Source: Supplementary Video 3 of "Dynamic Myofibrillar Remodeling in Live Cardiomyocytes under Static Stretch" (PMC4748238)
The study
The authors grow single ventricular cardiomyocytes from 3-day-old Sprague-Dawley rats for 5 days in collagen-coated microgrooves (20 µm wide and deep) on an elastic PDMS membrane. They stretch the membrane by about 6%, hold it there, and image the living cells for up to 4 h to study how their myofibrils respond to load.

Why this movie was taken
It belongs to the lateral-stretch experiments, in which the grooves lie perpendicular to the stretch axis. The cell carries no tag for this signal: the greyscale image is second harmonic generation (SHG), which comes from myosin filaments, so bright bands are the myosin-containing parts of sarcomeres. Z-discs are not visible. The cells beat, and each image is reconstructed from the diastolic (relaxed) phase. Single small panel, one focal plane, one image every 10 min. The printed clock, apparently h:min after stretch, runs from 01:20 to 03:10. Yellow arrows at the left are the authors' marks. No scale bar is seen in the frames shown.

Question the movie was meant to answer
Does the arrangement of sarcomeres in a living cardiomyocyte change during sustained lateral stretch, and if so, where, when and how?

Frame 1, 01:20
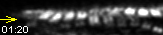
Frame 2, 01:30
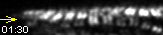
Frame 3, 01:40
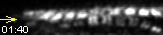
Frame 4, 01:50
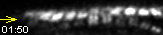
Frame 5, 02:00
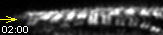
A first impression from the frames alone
One sense of shear may run through the whole lattice, including a reversal of A-band slant at the far end. The notes describe slip at the junction and slanted A-bands near the arrow as separate events, but they share one polarity. Near the arrow, the upper parts of A-bands lie toward the far end from the start. At the junction, stripes in line at 01:20 come to lean the same way. At the far end, the last main-row A-band slants the opposite way at 01:20-01:50, but from 02:10 to 02:40 its neighbour and the faint upper stripes lean in the common sense. The lower side row meanwhile shifts toward the arrow. Seen: the slants and shifts. Inference: the bundle undergoes slow lengthwise shear, with its upper side carried toward the far end, perhaps because the two sides are anchored differently to the groove walls or pull unequally. A spread of shear through the lattice could then prepare the place where the bundle parts into rows. Scan skew with residual motion, cell roll or focal change could imitate part of it.

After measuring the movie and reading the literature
Neighbouring myofibrils may slide past each other
In one stretched heart cell, an upper and a lower contractile strand appeared to creep in opposite directions by about a third of a sarcomere over 80 minutes, but an imaging cause is ruled out only as a full account of the first half-hour.

The tests that would settle this could not be run: there are no fixed marks, z-planes or unstretched movies, and strand-level slip was measured in this one cell only.

The first reader proposed that one sense of lengthwise shear runs through the myofibril bundle, even reversing A-band slant at its far end. Row-by-row measurement supports the first half as an observation and weakens the second.

Between 01:20 and 02:40 the upper main strand moves toward the far end while the lower strand moves toward the arrow end. On the far half they separate by 4.8 px, about 0.38 of a sarcomere repeat. Eight of eight intervals up to then add to the separation; the last three do not. Peak positions agree, and the estimate survives changes of filter, period and clipping. The sign is the same in 10 of 10 columns.

The far-end slant reversal is brief and reverts, as old A-bands dim and new upper material appears. At the arrow end one slant relaxes, and one of two junction columns shows no lasting trend. These count against a single shear of the whole lattice.

The main danger is instrumental. Rows were scanned slowly, over many beats each, so drift along the cell would skew the image; a uniform skew fits 64-90% of displacement variance. Skew must tilt the inside of a strand as much as it offsets neighbouring strands. In the first 30 min the inside did not tilt on average while neighbours were offset, unlike a synthetic skew, and the step follows the gap between strands. That clean part amounts to only 0.17 of a repeat. From 02:20 within-strand tilt is present, and skew can no longer be separated from shear. Four other movies show no accumulating skew, though Video 2 has skew noise of mixed sign.

Slow focal drift through staggered strands remains open. Slip does not follow appearance jumps, on 11 steps only, but staggered sarcomeres can give illusory SHG patterns.

Mechanism is untested. Unequal shortening or anchoring could drive slip, but nothing here shows that, nor that slip prepares row parting, nor that stretch causes it.

The paper reads the movie as template-based addition and shows this cell in Fig 5A; I found no mention of slip or slant in the text read. The nearest opened paper models shear stress from oblique Z-discs without slow slip. In one cell, slip between strands is the most likely single reading, at a little under even odds.

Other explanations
R1. Scan skew from sample drift or registration (about 25%). For: every row was scanned over many beats, slow axis across the myofibril, so axial drift shears the image. A uniform skew fits 64-90% of displacement variance, sums to -0.34 px/row, and has one sign in 9 of 11 steps. Within-strand tilt appears from 02:20. Video 2 has single-step skews up to 0.16 px/row. StackReg was used, mode not stated. Against: no within-strand tilt in frames 2-4, step rows differ left to right, and sums in the other four movies are small (-0.06, +0.05, -0.11, 0.00).

R2. Slow focal drift or cell roll through staggered strands, including SHG interference (about 25%). For: the far main row dims from 197 to 133 by 02:30 then partly recovers, the top row brightens, appearance jumps at 01:50-02:00 and 02:50-03:00, and staggered sarcomeres can give illusory SHG patterns. Against: slip steps do not follow appearance change (Spearman -0.06, p=0.85, n=11, low power), and the largest step is between the similar frames 1 and 2. Not excluded. Planes 2 µm above and below were stored but are not shown.

R3. New sarcomeres appearing rather than old ones moving (about 5% for main/low; likely for much of the top row and the slant reversal). Against for main/low: the same blobs are followed with coherence of at least 0.87 at x=120-154.

R4. Rotation: fitted vertical shear is at most 0.005 per step, too small.

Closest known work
PMC4748238 (opened; source): same cell; reports template-based addition and splitting, not slip.

PMC13216349 (opened by passages), nearest in idea: oblique Z-discs generate shear stress in a finite-element model of cardiomyocyte contraction. Same: intracellular shear from lattice geometry. Differs: a model from fixed images, no slow slip. Left as new: a time course of opposing strand displacement in one live cell, if not an imaging effect.

PMC4676038 (opened by passages), nearest in signal: SHG verniers between staggered sarcomeres are illusory. It is a warning against reading fine slants literally.

PMC5431221 (abstract only): mutant desmin distorts the lateral sarcomere lattice.

PMC9663467 and PMC10624428 (abstracts only): myofibril growth and Z/M-line organisation in cultured cardiomyocytes; no slip stated in the abstracts.

Lateral realignment of myofibrils during assembly is a familiar idea recalled from memory, not verified here; 10 searches of openly licensed titles and abstracts are a limited check.

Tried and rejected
Uniform skew as the whole account: rejected for frames 2-4 by the within- versus between-strand test with a synthetic control; not rejected as a contributor from 02:20. Rotation: rejected. Focus jumps as driver: no correlation in 11 steps; slow focal drift not excluded. Saturation: clipping at 160 changes little. Top-row displacement (+5 to +10 px on the left): not used, because coherence falls and new material appears. Main-row tracking at the second junction column x=108: not relied on, coherence down to 0.54 and slip not monotone. First registration of Video 5 started poorly; rerun with wider starts and a recovered 0.1 control. Not run: strand-level slip in Video 4. Not possible: unstretched controls, z-planes, fiducials.

